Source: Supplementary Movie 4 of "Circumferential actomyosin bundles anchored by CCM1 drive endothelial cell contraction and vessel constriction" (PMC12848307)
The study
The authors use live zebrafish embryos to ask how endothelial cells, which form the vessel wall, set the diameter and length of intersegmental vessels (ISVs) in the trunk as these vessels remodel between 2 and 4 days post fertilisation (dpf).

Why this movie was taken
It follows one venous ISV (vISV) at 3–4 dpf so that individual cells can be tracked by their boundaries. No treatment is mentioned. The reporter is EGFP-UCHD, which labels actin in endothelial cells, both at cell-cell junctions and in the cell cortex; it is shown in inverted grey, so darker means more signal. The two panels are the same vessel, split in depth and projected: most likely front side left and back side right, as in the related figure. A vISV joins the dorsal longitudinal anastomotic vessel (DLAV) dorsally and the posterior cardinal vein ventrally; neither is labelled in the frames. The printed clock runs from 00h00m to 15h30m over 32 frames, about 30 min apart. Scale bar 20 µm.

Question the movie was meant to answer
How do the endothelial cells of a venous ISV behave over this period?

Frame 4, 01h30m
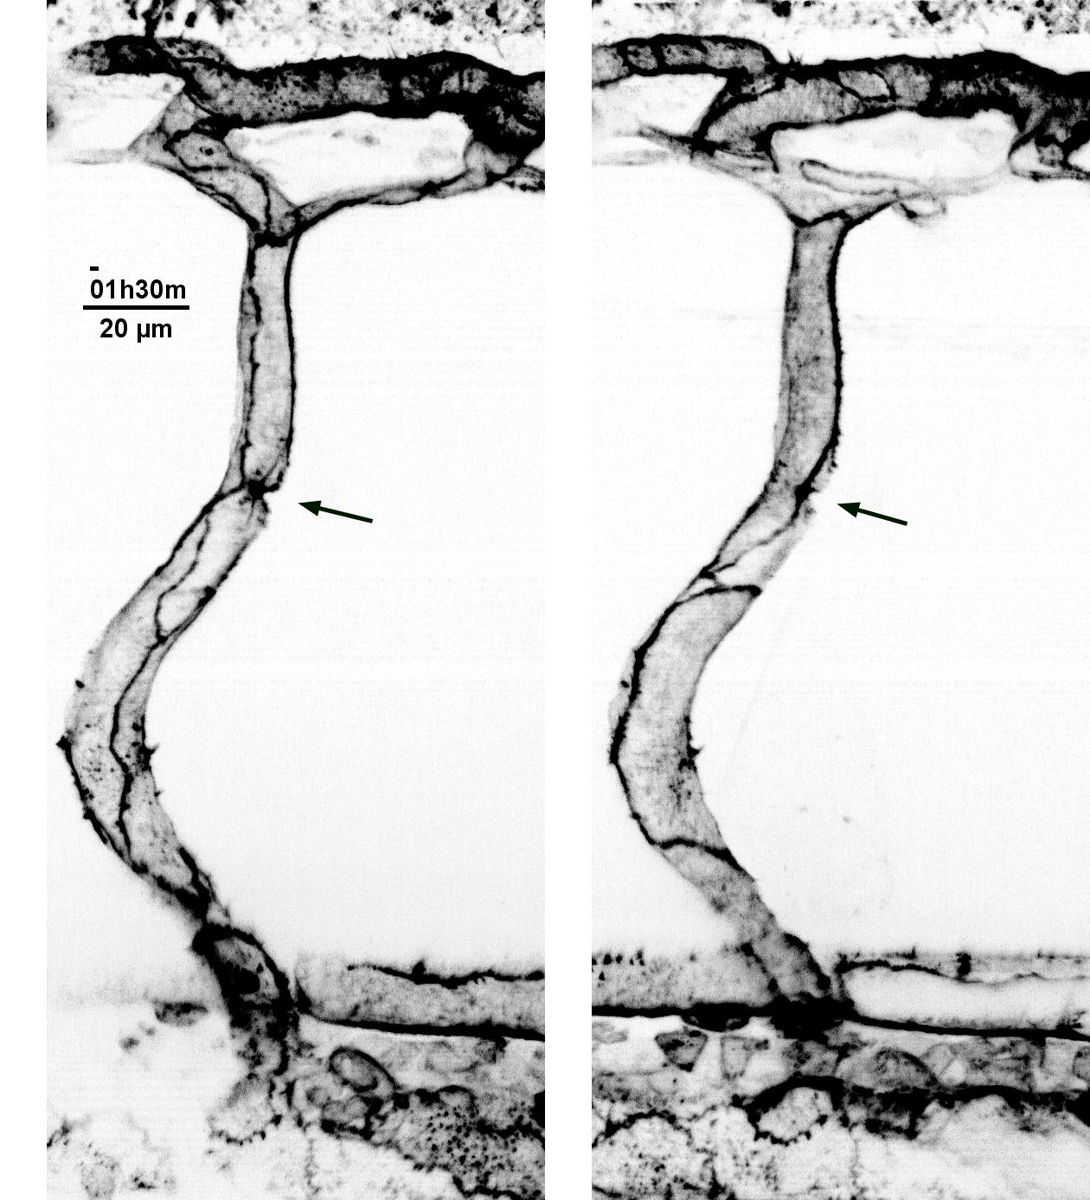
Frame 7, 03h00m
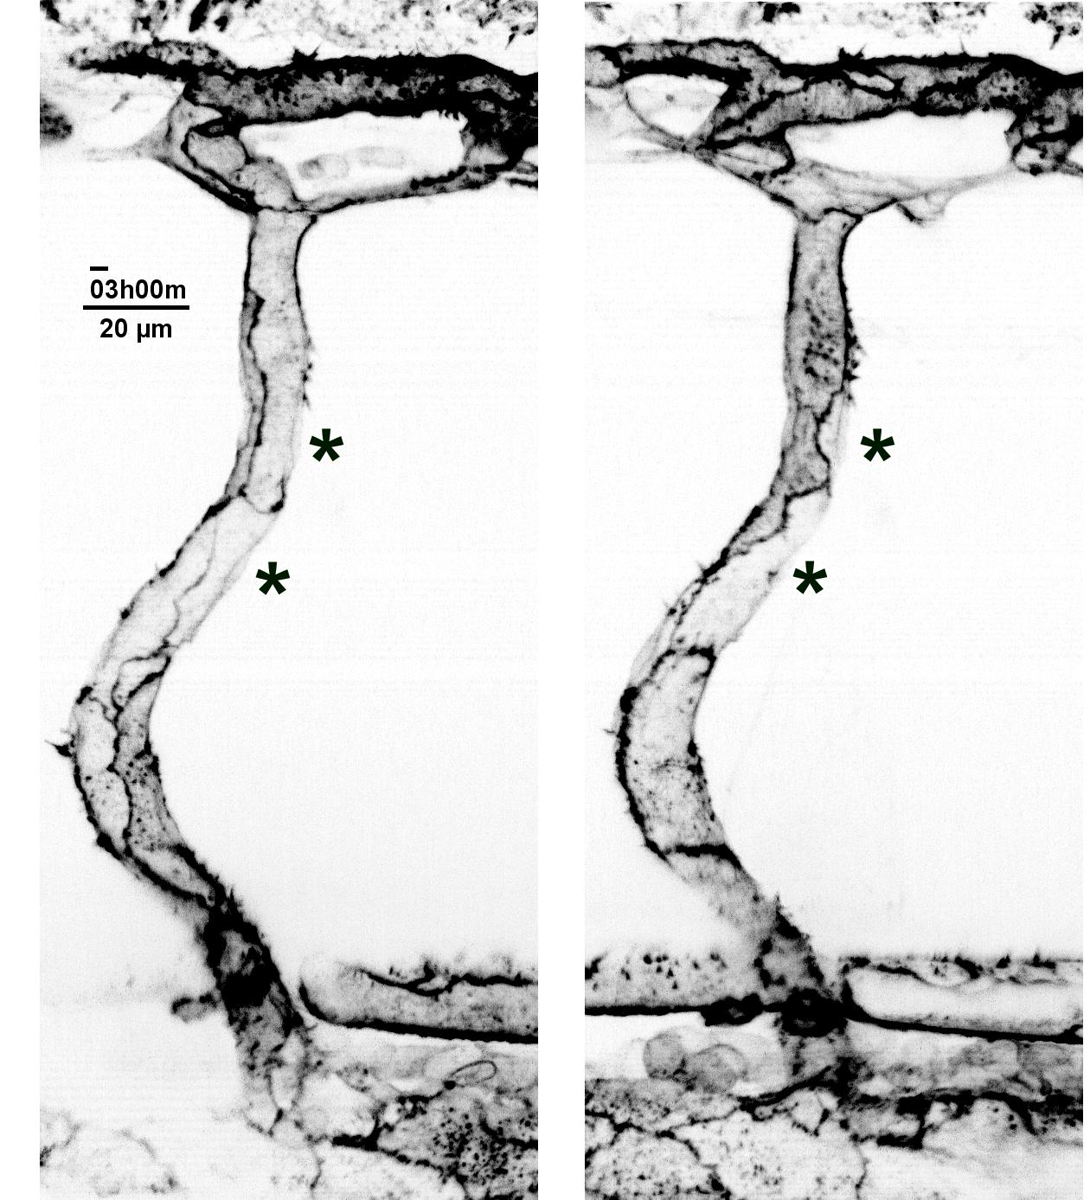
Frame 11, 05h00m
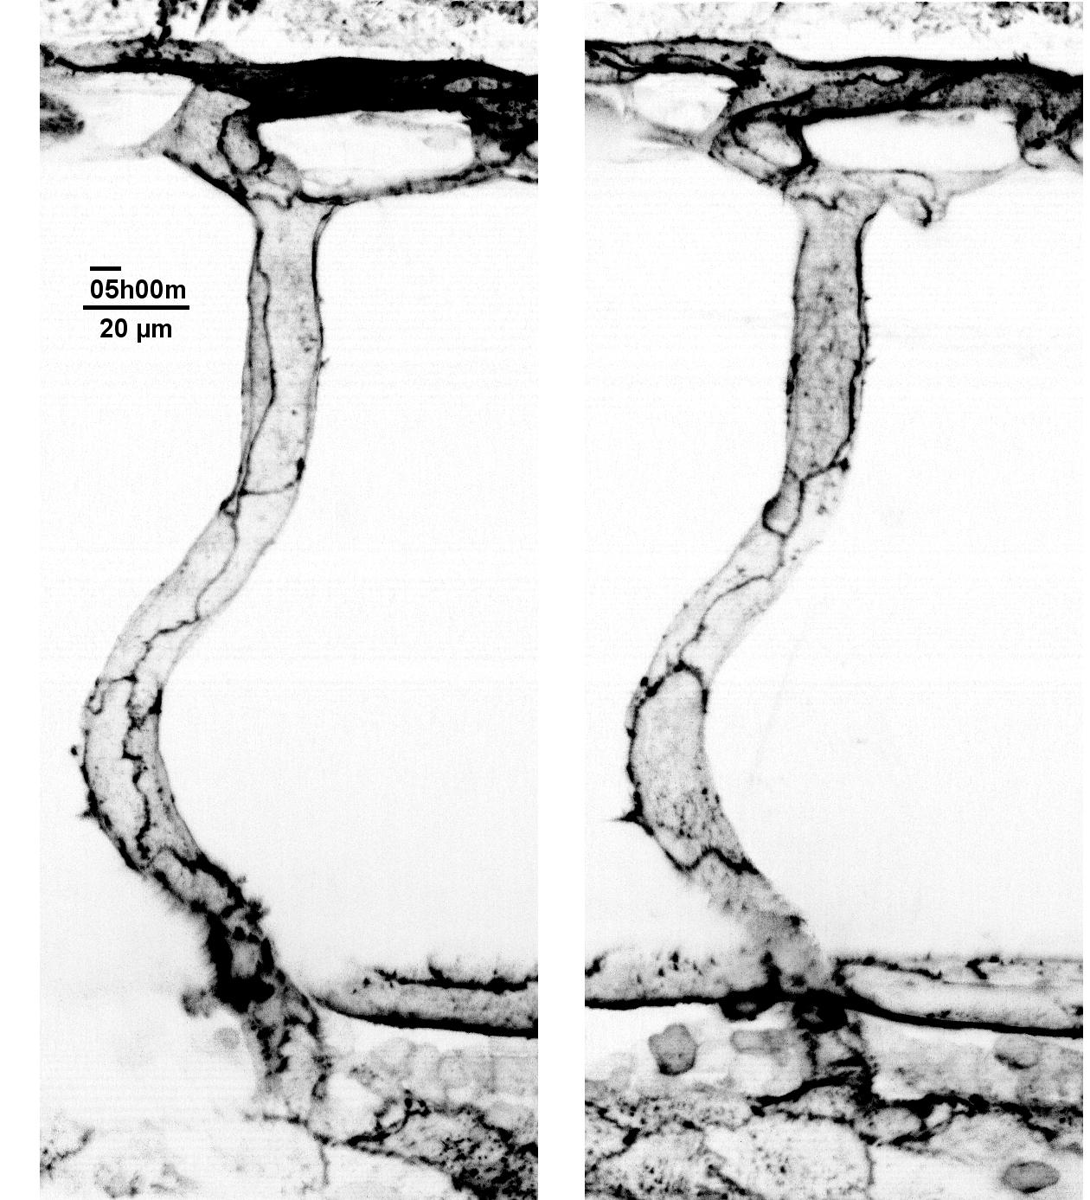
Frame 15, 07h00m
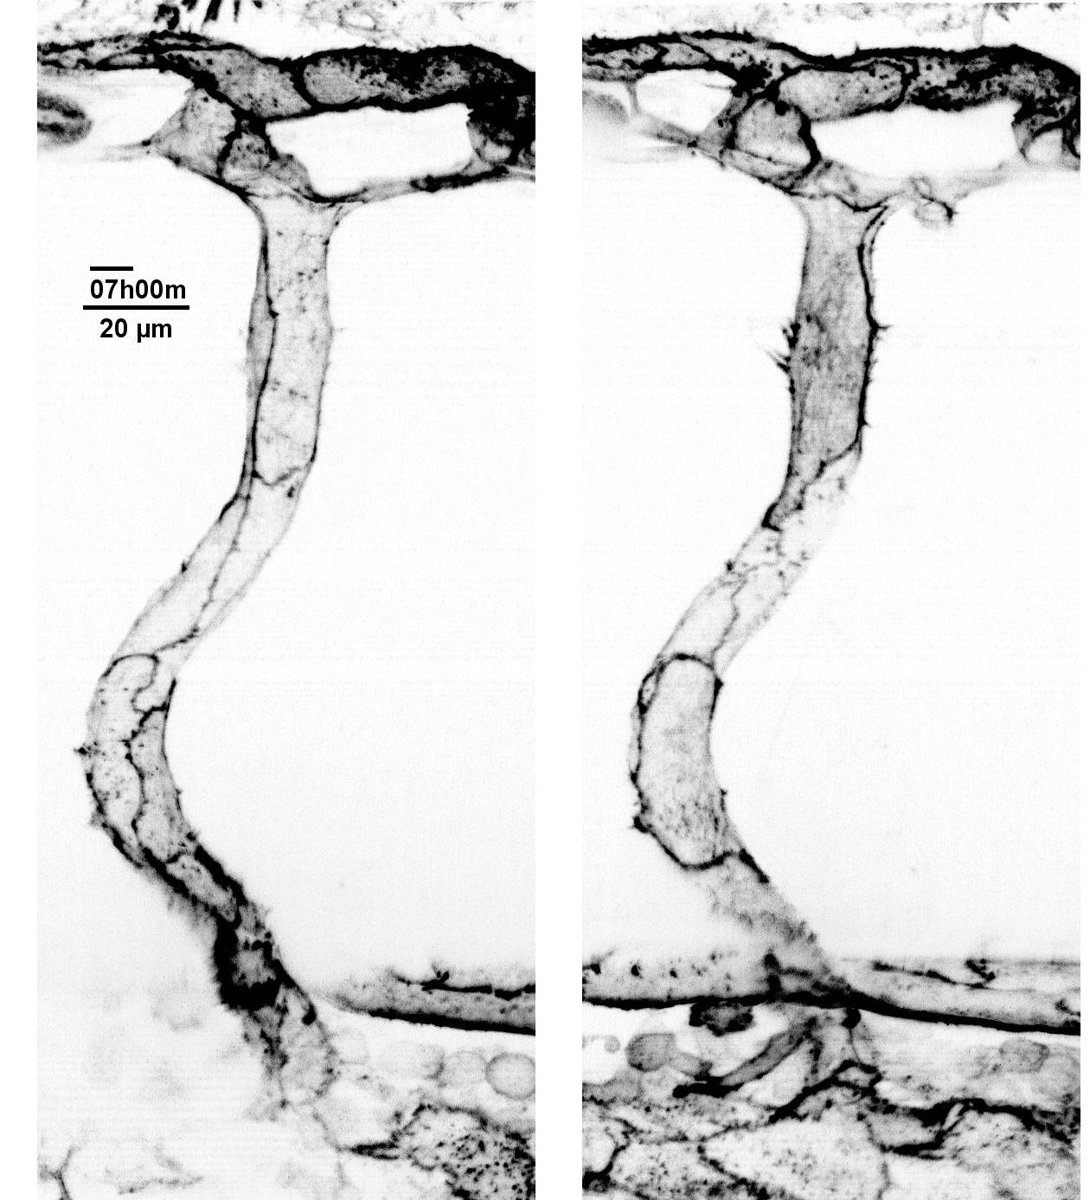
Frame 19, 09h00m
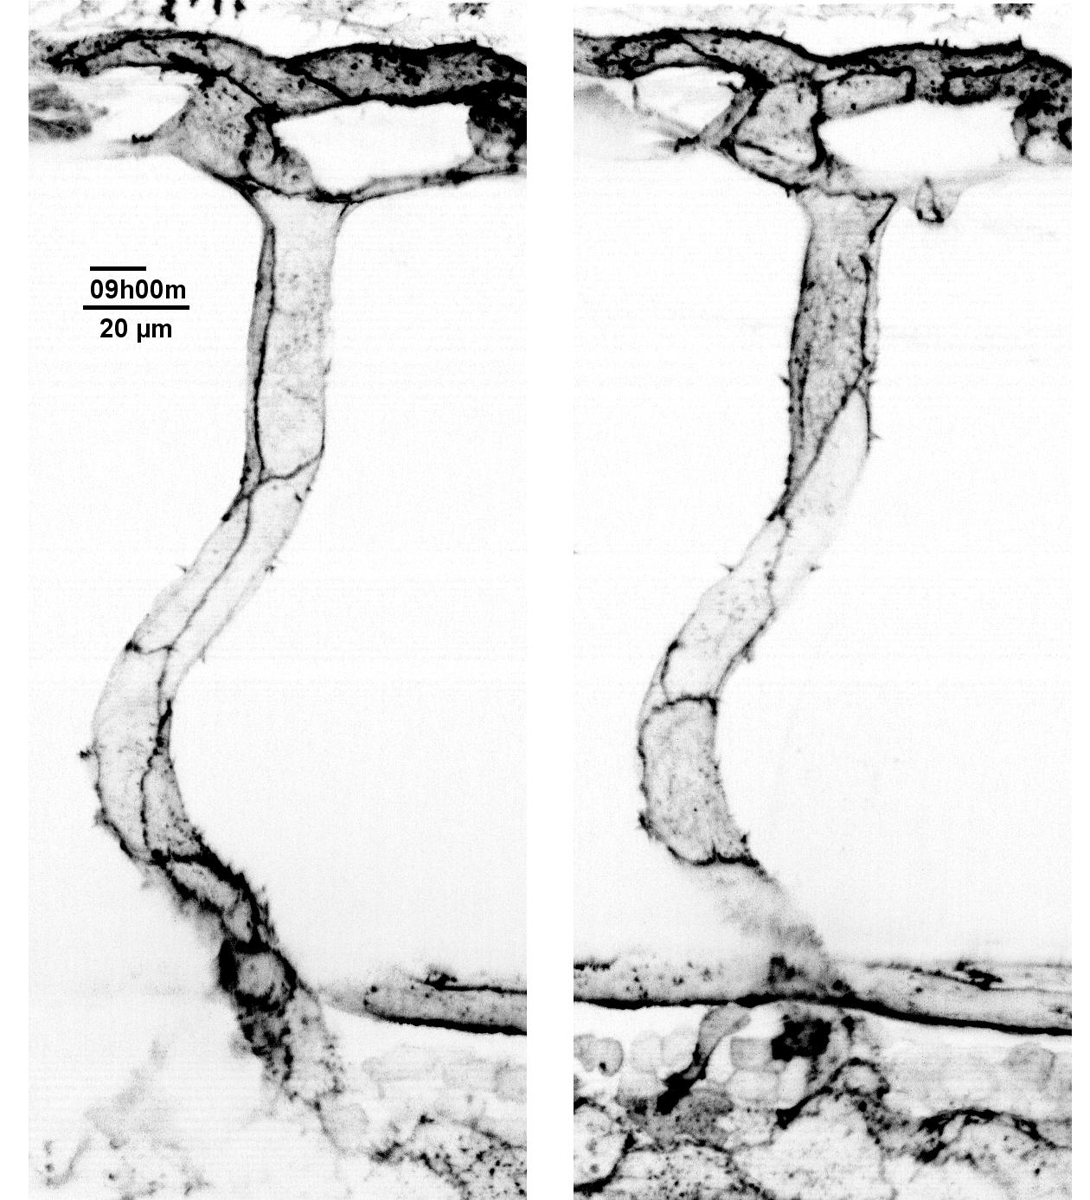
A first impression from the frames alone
End-to-end daughters may slide into a partly side-by-side arrangement in the only segment that widens. Seen: the division leaves a transverse junction (about 01h30m-03h00m). By 09h00m the ventral daughter has pushed dorsally along one side of the back face beside the dark cell. That cell's stepped end becomes a long oblique border, and the daughters' junction is oblique from about 13h00m. The dorsal segment widens over the same hours, mostly 03h00m-11h00m, while the bend does not. Inference: intercalation may put more cell width around the circumference there, turning an axial division into local calibre gain. Cell placement after division, rather than cell number alone, would then matter. Passive widening under pressure could tilt the borders instead.

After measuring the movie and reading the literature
Daughter cell wedges in where vein already widens
In the one zebrafish trunk vein followed cell by cell, the lower daughter of a dividing wall cell slid up beside its sister and a neighbour as the vein got wider there, but more than half of the widening higher up came earlier and with no cell added around the vessel.

The question was whether a cell division laid end to end in a zebrafish intersegmental vein makes the vessel wider because the daughters then slide side by side. Three tests that would settle it cannot be run here: true cross-sections from z-stacks, veins with division or flow blocked, and a second vein with an inserting daughter. The one other divided vein available spoke against a general link.

The rearrangement is real in this one vein. The division leaves a transverse junction at 02h00m. The ventral daughter then advances on the back face between the dark cell and its sister, about 22 µm relative to the vessel neck, mostly between 07h00m and 09h00m (tips read by eye). The sisters' junction is oblique by 08h00m. Against reading this as wholly new, the mother's border with the dark cell was already oblique; net gain is about 13 µm.

The projected widening is also there: 41-47% in the three dorsal bins, 28% in the overlap zone, 10% or less below, none at the bend. An artery without a marked division shows no comparable rise, -5 to +14%.

As a general account the proposed cause fails. In the two uppermost bins more than half the gain precedes the main wedge advance, and at the height measured there two cells surround the lumen throughout; the dark cell's projected width goes from 14 to 26 µm, the dorsal daughter's from 12 to 16 µm with large scatter. In Movie 3's vein the dorsal segment also ends wider, though its daughters stay largely end to end and part of its widening came before division.

Locally the idea survives. At the one overlap height measured, the count goes from two to three; perimeter rises 7.2 µm and the inserted cell measures 8.1 µm between frames 11 and 32. Intermediate frames scatter, and wedge and width rise together, so pushing cannot be told from filling slack.

The source paper draws this rearrangement for this vein (Supplementary Fig. 3c). In what I read it does not mention the widening, and its averages go the other way: veins narrow from 3 to 4 dpf with fewer cells around the circumference (Figs 1b, 2e). Orthogonal division in multicellular vessels and cell number as a determinant of calibre are known.

Best reading, for this vein only: early widening of existing cells, with a post-mitotic daughter inserting at the lower edge of the widening zone (about 65%). What drives the widening is untested, and a flattening or twisting tube could supply part of it.

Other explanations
(a) Intercalation turns an axial division into calibre gain (first reader). As cause of the whole dorsal widening: about 10%; gain comes first and is largest where the count stays two, and 0 of 1 other divided vein shows it. As a local contribution in the roughly 18 µm overlap zone: about 40%; supported by the width budget at one height of one vein.
(b) Passive tilting as the tube widens: about 25% as the whole account of the border change. For: widening runs dorsal to ventral and reaches this level as borders tilt. Against: B's tip travels about 22 µm relative to the neck and takes up new perimeter.
(c) Recovery from mitotic rounding, B retaking the mother's oblique border: part of it, about 60%. For: the oblique border in frames 1-3. Against being all: B ends about 13 µm beyond the mother's position.
(d) Flattening or twist of an elliptical tube giving much of the projected widening: about 15-20%; not excludable without z-stacks. Halo, bleaching or drift are unlikely: the bend does not widen in the same frames, and the same measurement on Movie 2 gives no comparable rise.
(e) Mesh actin, which the authors correlate with widening over minutes: compatible, untested at 30-min steps.

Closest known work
Nearest: PMC12848307 (opened; the source): same vein, same rearrangement drawn, and vessel strain split into cell number and cell width on static samples. Left as new: this vein's dorsal widening, its timing relative to the wedge, and a perimeter budget at two heights, all from one vein.
PMC4610218 (opened, passages): division in zebrafish trunk vessels; division plane in multicellular tubes always orthogonal to the lumen axis, lumen kept open. Same starting geometry; passages read do not follow daughters to a side-by-side layout or measure width.
PMC8918813 (opened, passages): cell exchange and local proliferation set ISV diameter; 26-44 hpf, tracked by nuclei, no cell-by-cell perimeter budget in passages read.
PMC6119192, PMC3795766, PMC8318303, PMC11392406, PMC7533553 (not opened; titles and abstract openings only): junction-driven rearrangement, pruning, cell shape and aortic diameter, oriented division.

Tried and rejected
First width traces used windows too narrow for the later, shifted vessel and gave false late narrowing; replaced. Asterisks and arrows inflated frames 5-10; masked afterwards. Bend widths leak at threshold 10 in early frames; the -14% there is not relied on. The vertical line inside D on the back panel (frames 24-32) was considered as a third cell; it lies at the same x as the front A/D junction, so most likely that junction caught by the depth split. If it were a real extra border, the count of two at y 332 would fail late on, though not for the early half of the gain. Fixed image bins do not follow tissue exactly (neck moves about 2-4 µm). Movie 3's lower bins are contaminated by muscle signal and a side branch and were not used.

